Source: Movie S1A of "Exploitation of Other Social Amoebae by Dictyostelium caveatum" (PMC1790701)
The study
The authors mix D. caveatum with other social amoebae, mainly D. discoideum, and use live-cell microscopy to follow single-cell contacts and the development of mixed populations.

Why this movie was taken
To watch direct contacts between living single cells of the two species. D. caveatum is labelled with Cell Tracker Red; D. discoideum expresses GFP. The cells are in HL5 medium in a glass-bottom dish, imaged with a 40x objective. Layout, inferred by matching cell positions: top left, phase contrast with clock; top right, GFP (D. discoideum label); bottom left, red (D. caveatum label); bottom right, blank in the first and last frames. Fluorescence is shown in grey. The authors say to ignore an artifact in the red channel, probably the speckled patch right of centre. Title text covers part of the first frame; the caption mentions red and green arrows. The clock, read as h:min:s, runs from 00:00:00 to 01:54:38 over 376 frames, about 18 s apart on average (the methods say 5–10 s). No scale bar is visible in the first or last frame.

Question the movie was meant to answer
What do cells of the two species do when they meet, and where does each label go over time?

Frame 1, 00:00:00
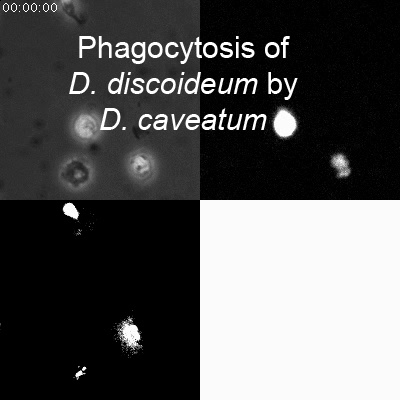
Two species of social amoeba share the dish, and the movie asks whether one treats the other as food. Both normally crawl by actin-driven protrusions and engulf bacteria in phagocytic cups, then digest them in acidified phagosomes; in HL5 they can also feed by drinking medium. D. caveatum is known from other work to prey on fellow amoebae, and the title announces phagocytosis. GFP is made by D. discoideum itself, whereas Cell Tracker Red is a preloaded dye, so GFP appearing inside a dye-marked cell would indicate transfer of prey material. GFP can later fade through acid quenching or proteolysis.

For now the species are separate. Two rounded, phase-bright cells carry GFP: one intensely, the other dimly and in two lobes, perhaps from lower expression or vacuoles excluding GFP. A tapered cell at the field's edge is strongly dye-labelled, and its shape suggests it is polarised for crawling. The darker, probably flatter cell beside the bright D. discoideum lacks GFP and has only small dye patches, so it is probably a weakly labelled D. caveatum. A narrow gap still separates this pair, and neither dye-bearing cell contains detectable GFP, so no ingestion is evident yet.

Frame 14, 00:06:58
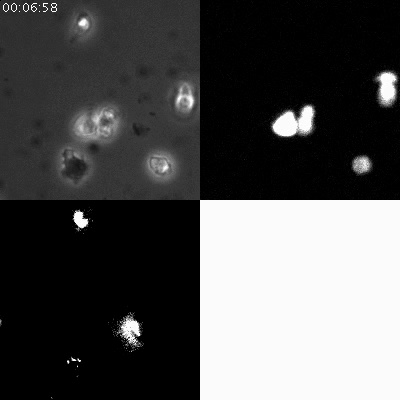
Both species are exploring the dish, and the only close contact so far is between two D. discoideum. The intensely GFP-positive cell stretches into a dumbbell from 1:54 to about 4:30 and rounds again, then a second GFP cell appears against it at 5:42. The newcomer is first blurred and haloed, then sharp, so it probably settled from the medium; the sequence argues against division of the elongated cell. Neither partner carries detectable dye, so this is not predation. Another GFP cell has also arrived at the field's edge.

The strongly dyed D. caveatum alternates between rounded and elongated, with little net travel. The weakly dyed cell extends a process toward the bright D. discoideum at about 2:30 to 3:50, retracts it, and probes again from 6:20, probably by actin-driven protrusion and without a lasting grip. It remains GFP-free, so it has taken in no detectable prey.

The dim D. discoideum's lobes merged within about a minute as it moved, favouring a passing change of shape over lasting vacuoles, while its GFP stayed weak.

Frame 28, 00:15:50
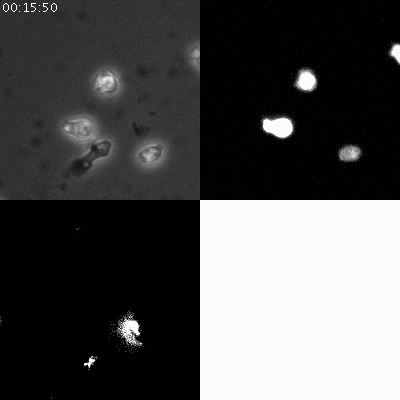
The weakly dyed D. caveatum has now polarised toward the bright D. discoideum. It stayed compact until about 12:40, sent out a process by 14:34, and by 15:50 forms a dumbbell whose broad front lobe passes close beside its neighbour, leaving a gap of roughly a quarter of a cell's width. Actin polymerisation probably drives the front while myosin II contracts the rear. Its dye patches stay behind the front lobe, as expected if the dye sits in vesicles, and it contains no detectable GFP. This is close approach without visible contact or engulfment; whether it tracks a prey signal or arrived by chance remains open.

The two D. discoideum had parted by 10:08, so their contact was transient. The brighter one then held out a narrow process on its other side; this began before the D. caveatum extended, so it is probably not a response to it. The dim cell fades as it elongates and flattens, then partly recovers on rounding, suggesting that thickness rather than GFP loss explains the change. The strongly dyed D. caveatum has crawled out of view.

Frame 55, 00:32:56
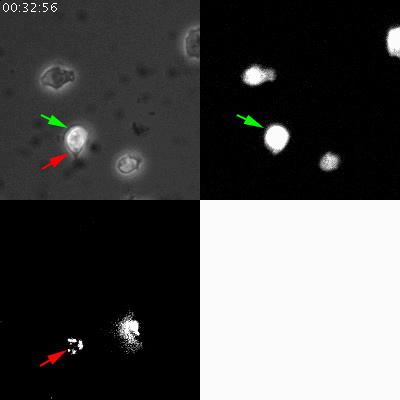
The weakly dyed *D. caveatum* has seized the bright *D. discoideum* and now seems to be engulfing it, after an earlier approach that did not hold: it was compact again by 17:44, and at 20:54 it probed in another direction. The prey pushed its own lobe toward the predator from about 24:40, but a narrow gap remained at 25:20. By 25:58 they are joined, the predator a column with the prey at its head and the prey's GFP tapering into it. At 26:36 a small GFP body lies apart inside the column near the dye patches. This is the first sign of prey material in a dye-bearing cell, either a bitten-off fragment or a lobe drawn in through a neck too thin to detect; *D. caveatum* is known to nibble *D. discoideum* (PMC8616307). A second broad prey lobe reaches into the column at 29:08 and dimmer specks follow, so the predator seems to pull repeatedly.

By 32:56 the column has shortened around the prey, leaving only a short tail, and the dye patches have spread over the prey's lower half. An actin-driven phagocytic cup probably advances over the prey, but a flat projection cannot show whether it has sealed. GFP remains intense, so there is no sign of digestion. Other *D. discoideum* keep changing shape and moving nearby.

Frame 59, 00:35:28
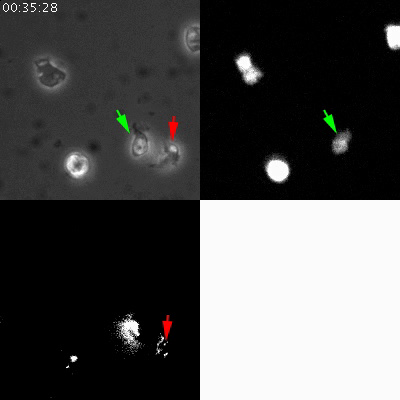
The first *D. caveatum* has probably finished closing around its prey. The prey's GFP loses its taper and becomes a sphere by 34:12, and by 35:28 both cells form one round, phase-bright body with no separate predator tail. The dye patches stay within its outline as it shifts, so the pair travels as a unit. Membrane fusion at the cup's rim would seal the prey in a phagosome, though sealing cannot be resolved here. GFP stays saturated, so small losses would be hidden, but there is no sign of digestion.

A second *D. caveatum* arrives at 34:12, flat and spiky with protrusions, and reaches the dim *D. discoideum*'s side in just over a minute. Its sparse dye speckles suggest it is not the strongly dyed cell that left. It then becomes more compact and haloed, reaching a low extension toward its neighbour. It contains no detectable GFP, so this is an approach, not yet capture. The dim cell keeps changing shape and crawling; its shift is too small to call escape.

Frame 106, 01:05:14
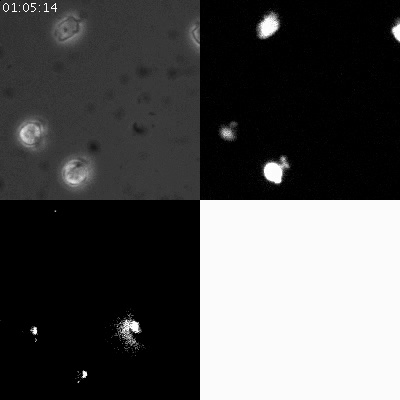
The second *D. caveatum* has captured the dim *D. discoideum*, and quickly. The two press together at 36:06 and occupy one outline by 36:44. The prey's GFP forms two bodies by about 38:00 and three by 48:46, all inside that outline. The predator's constricting cortex may be pinching the prey into pieces, or thin necks may still join the lobes. This meal is too dim to saturate: its summed GFP holds level from about 37 to 50 minutes, already divided, then drops by about a third by 1:05:14. Breakup therefore precedes the loss, which fits the start of acid quenching or proteolysis. Before capture the same cell held its GFP for half an hour, which argues against bleaching.

Dye and GFP travel together, strongly supporting internalisation and showing that a loaded predator can still crawl. It meets the first predator at about 50:00; the two *D. caveatum* stay in contact for some ten minutes and part by 1:00:10, neither ingesting the other.

The first predator extends a GFP-free lobe at 45:36, moving independently of its prey. That prey later shows bright side lobes and, by 1:05:14, small dim bodies at or just beyond the predator's phase-bright rim, probably fragments. Saturation hides modest losses in this meal. The other *D. discoideum* remain uncaptured.

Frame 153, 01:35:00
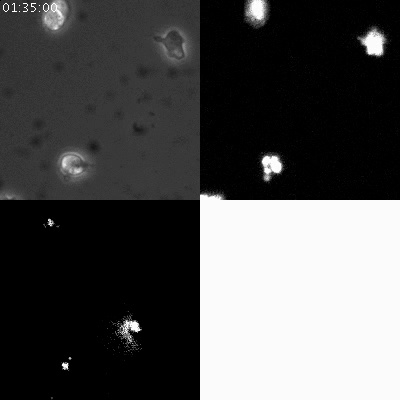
The second *D. caveatum* has taken a second prey before finishing its first. Its first meal breaks into about five faint specks by 1:15:22, and their summed GFP falls to about 30% of its level just after capture by 1:16:38. A falling total is not explained by smaller or thinner bodies alone; it fits acid quenching or proteolysis, though lost or out-of-focus pieces cannot be excluded. The predator then elongates and crawls toward the nearest uncaptured *D. discoideum*. They are still apart at 1:22:58, joined at 1:23:36 as a column with the prey at its head, as in the first predator's capture, and within one outline by 1:24:14. The old specks are still visible as they join. Dye and bright GFP stay together through 1:35:00. A strongly dyed cell passes near this prey around 1:19:10, but the sparse patches and old specks identify the second predator.

A small GFP body stands apart at the first predator's rim at 1:07:46 and is lost to view by 1:10:18, rejoined or hidden by the bright meal. Another bud appears on the opposite flank by 1:12:12, broad lobes by 1:24:52 and a cluster of about four bodies by 1:33:44, still bright. Constriction by the predator, or membrane fission of its phagosome, could divide the prey and expose more surface to enzymes. Another *D. discoideum* crawls in, still free and extending protrusions.

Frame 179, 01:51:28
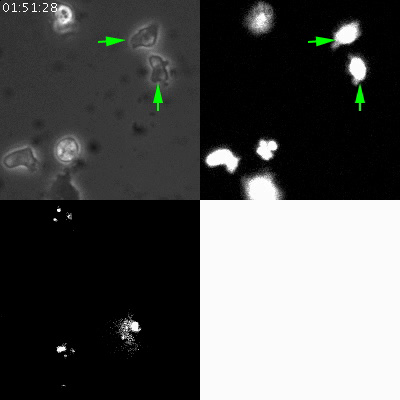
Touching is not enough to trigger engulfment: two *D. discoideum* meet, press together and part intact. The cells in the arrowed pair, both GFP-positive and without detectable dye, touch briefly at about 1:42:36, separate, then lie broadly against each other from 1:46:24 for more than four minutes and are apart by 1:51:28, each still deformable and brightly labelled. *D. caveatum* enclosed the dim prey within about a minute of contact, so time in contact is not what was missing; the difference probably lies in how the predator recognises or grips another cell, perhaps through surface ligands, though one pair cannot establish this. In rich medium, growing *D. discoideum* have little drive to aggregate, which fits a passing contact.

The first predator stays rounded while its meal rearranges, from a curved mass at 1:43:14 to about four bright lobes by 1:45:08, which persist to 1:51:28. They may be separate fragments or still joined, and nothing shows digestion. The second predator's dye now sits in several patches and its GFP looks dimmer and diffuse, possibly early quenching or proteolysis, but the rounded cell may simply have left focus. More *D. discoideum* have crawled in.

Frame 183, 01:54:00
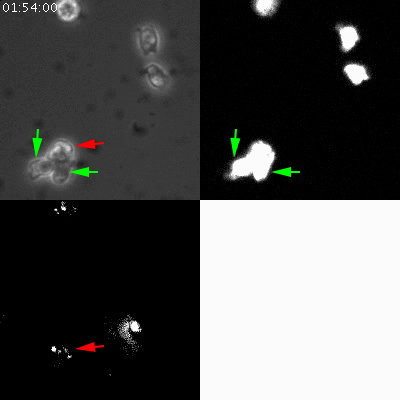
Two free *D. discoideum* have crawled up to the loaded first predator, so here the prey close the gap. The predator stays rounded and nearly in place. One prey sits beside it by 1:52:06. The other is broad and flat, then gathers itself at 1:52:44 and sends a GFP-filled protrusion toward the gap between them, probably actin-driven. They press together by 1:53:22, and by 1:54:00 all three cells form one cluster.

GFP now covers most of the predator's outline, hiding its separate meal lobes. A prey cell probably extends over or under it; early engulfment is possible, but both newcomers keep distinct bodies outside. Attraction to a secreted cue or a chance collision could each explain the approach. Whether a full predator can grip more prey remains open.

The second predator's GFP brightens again near the field's edge, so its earlier dimness was probably focus or geometry rather than digestion. The other *D. discoideum* pair stays apart.

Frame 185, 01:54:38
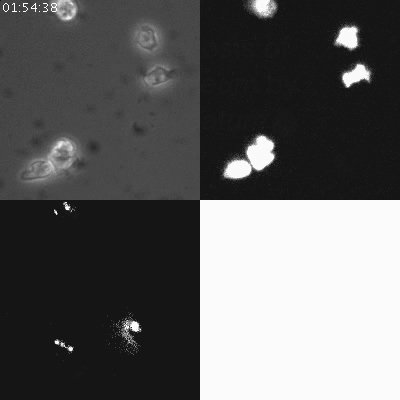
The loaded first *D. caveatum* and one newcomer now share a single compact outline, while the other newcomer has drawn back. The lower prey, a distinct bulge at 1:54:00, no longer stands out by 1:54:38. The shared body has shortened, with dye patches lined across its upper half and lobed GFP on both sides of them.

Engulfment of another prey is plausible, and its speed fits: the second predator went from touching its prey to sharing one outline with it in about the same 38 seconds. Still, no cup is visible. The newcomer could equally be compacted against, over or under the predator, and the saturated lobes cannot be assigned to old meal or new. The other prey is elongated, its tapered end pointing away, with only a thin seam or gap at the predator, so contact again did not guarantee capture.

Distant *D. discoideum* keep extending protrusions without pairing. The second predator still holds GFP and dye together. Both predators retain GFP from their prey, and digestion of these bright meals is not demonstrated.

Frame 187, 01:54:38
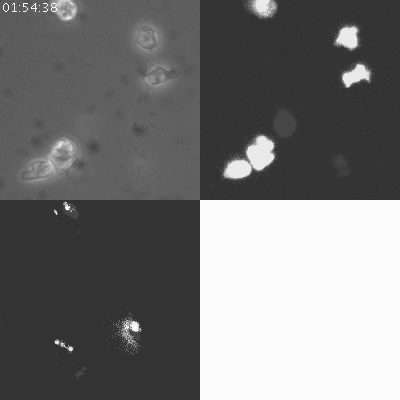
Nothing biological happens here: the clock stays at 01:54:38, and every cell keeps exactly the same outline, GFP and dye pattern. The living sequence has paused, so this hold says nothing about whether the first *D. caveatum* keeps its meal or takes the newcomer pressed against it.

The faint GFP bodies and dye patches appearing in empty places are a dissolve into another image, not arriving cells, released prey or leaked dye. Their layout resembles the opening scene, with one compact *D. discoideum*, a dimmer two-lobed one, a dyed *D. caveatum* at the edge and another with small patches, so the encounter is probably about to be replayed. The slight loss of contrast between cells and background comes from the same blend and is not GFP quenching.

Only this run of the recording stops here, with the newcomer's fate and the digestion of the bright meals unresolved.

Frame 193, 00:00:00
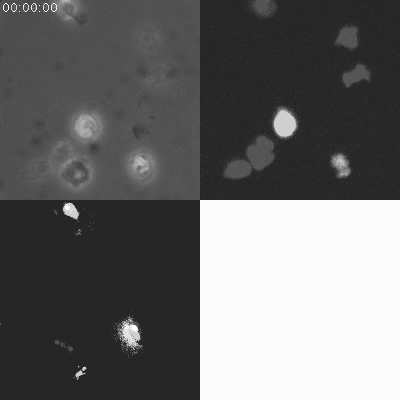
No cell acts here: the closing scene fades evenly while the opening one strengthens and the clock returns to 00:00:00, confirming the replay I suspected. The waning GFP of the loaded predator and the free *D. discoideum* is therefore not digestion or quenching, and the strengthening prey GFP is not new expression. The faint GFP over the strongly dyed *D. caveatum* at the field's edge belongs to the second predator of the ending, which occupied almost the same spot, so it is not ingested prey.

The overlap does allow a comparison across nearly two hours. The first predator ended within about one cell diameter of where it began, so it fed with little net travel. Its dye went from one compact group to a string of patches, probably as vesicles were displaced around the meal. The final GFP mass is lobed and somewhat larger than the original prey, which could mean a divided meal, the newcomer's added signal or both.

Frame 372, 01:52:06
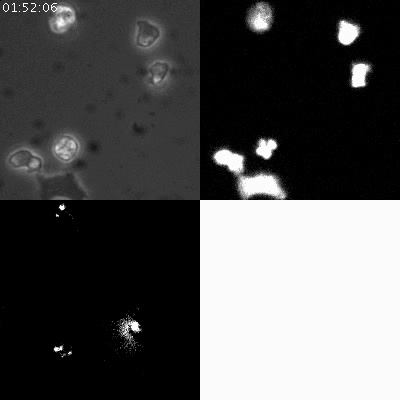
This is the late encounter again, at 1:52:06, just before the two free *D. discoideum* press against the loaded first predator, and no new feeding has taken place. Both prey still keep their own outlines, clear of the predator. They nearly touch each other, the flat one spread out below and the two-lobed one alongside.

The predator's GFP is a compact cluster of about four lobes inside its round, phase-bright outline, with dye patches among them. The cluster covers roughly half the area the prey did as an intact cell at 00:00:00. Phagosomes may have shrunk the meal by removing fluid or starting digestion, but stacked lobes would also look smaller, and saturation hides any dimming.

My last note left open why the final GFP mass was larger. This compact meal, only two and a half minutes earlier, favours signal added by the newcomer, whether engulfed or merely overlapping.

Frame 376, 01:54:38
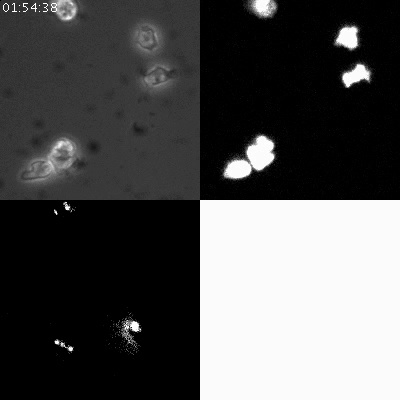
This is the same late encounter played again, so it adds no new capture, but it shows the contact tightening in steps. The flat *D. discoideum* retracts its broad sheet and sends a protrusion toward the loaded predator by 1:52:44. By 1:53:22 both prey press together under a meal cluster that is still distinct. By 1:54:38 one prey, probably the formerly flat one, is packed into the predator's outline, while the other rounds up beside it.

The shared outline is only moderately larger than the predator's alone, yet GFP now nearly fills it. Its saturated area is about two and a half times that of the meal before contact, an increase close to one whole free cell, so the newcomer's entire body, not just an edge, lies within that outline. The dye patches form a row between a small upper GFP lobe and a larger lower mass, so predator cytoplasm is perhaps squeezed between old meal and newcomer. Engulfment would do this, but so would a prey cell pressed over or under it.

Speed does not argue against engulfment: contact had begun by about 1:53:22, and the second predator enclosed its first prey within about a minute of contact.

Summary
*D. caveatum* hunts *D. discoideum* as single cells: it crawls up, grips and draws prey in, probably through an actin-driven phagocytic cup that seals into a phagosome. The first predator approached at 15:50, withdrew, joined its prey by 25:58 and had a small GFP body inside at 26:36. Its dye lay over the prey's lower half at 32:56, and by 35:28 the two formed one rounded body. A second predator arrived at 34:12, pressed against the dim prey at 36:06 and shared one outline with it by 36:44. That meal divided into two GFP bodies by about 38:00 and five faint specks by 1:15:22. The predator took another prey between 1:22:58 and 1:24:14. The first meal became about four bright lobes by 1:33:44. *D. discoideum* that met each other parted intact (10:08, 1:51:28), and so did the two predators after some ten minutes in contact (1:00:10). Late on, two free prey reached the first predator; at 1:54:38 one appears packed into its outline, its fate unresolved. The rest of the file replays these events.

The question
The movie answers largely. On contact, *D. caveatum* engulfs *D. discoideum*, whereas cells of the same species touch and separate. The first capture is clearest from 25:58 to 35:28; for the second, GFP and dye travelling together until 1:00:10 and beyond strongly support internalisation. GFP moves into dye-bearing predators, while dye stays as patches in the predators and is never detected in free *D. discoideum*. The second predator's first meal, too dim to saturate, kept its total GFP until about 50 minutes, then fell to about 30% of its post-capture level by 1:16:38. This supports acid quenching or proteolysis, though pieces lost or out of focus are not excluded. GFP stays bright in the first meal to the end, where saturation hides modest loss. Phagosome sealing and the late newcomer's fate remain unresolved in this flat view.

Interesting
First, meals divide before they fade. The dim meal was already in two or three bodies while its total GFP was still level. The predator may break prey mechanically, or split the phagosome, before digestion, exposing more surface to enzymes. I am confident of this order in one meal, but not of true separation, since thin necks could escape detection. Confocal stacks with a phagosome-membrane marker and a pH-insensitive prey label would test this.

Second, a small GFP body appeared in the first predator at 26:36, before the prey was enclosed, and a second prey lobe was drawn in at 29:08. It could be a bitten-off piece or a lobe drawn through a thin neck. *D. caveatum* is known to nibble *D. discoideum* (PMC8616307), so a bite is plausible; confidence is low to moderate. Photobleaching the prey's GFP would show whether the two were connected.

Third, one predator fed again about 48 minutes after its first capture, with specks of the first meal still inside, and free prey pressed against the other loaded predator. A partly digested meal does not stop feeding, and prey may not avoid predators. Confidence is fairly high for the former in this cell and low for the latter. Many tracked encounters, with differently coloured prey offered in sequence, would test both.

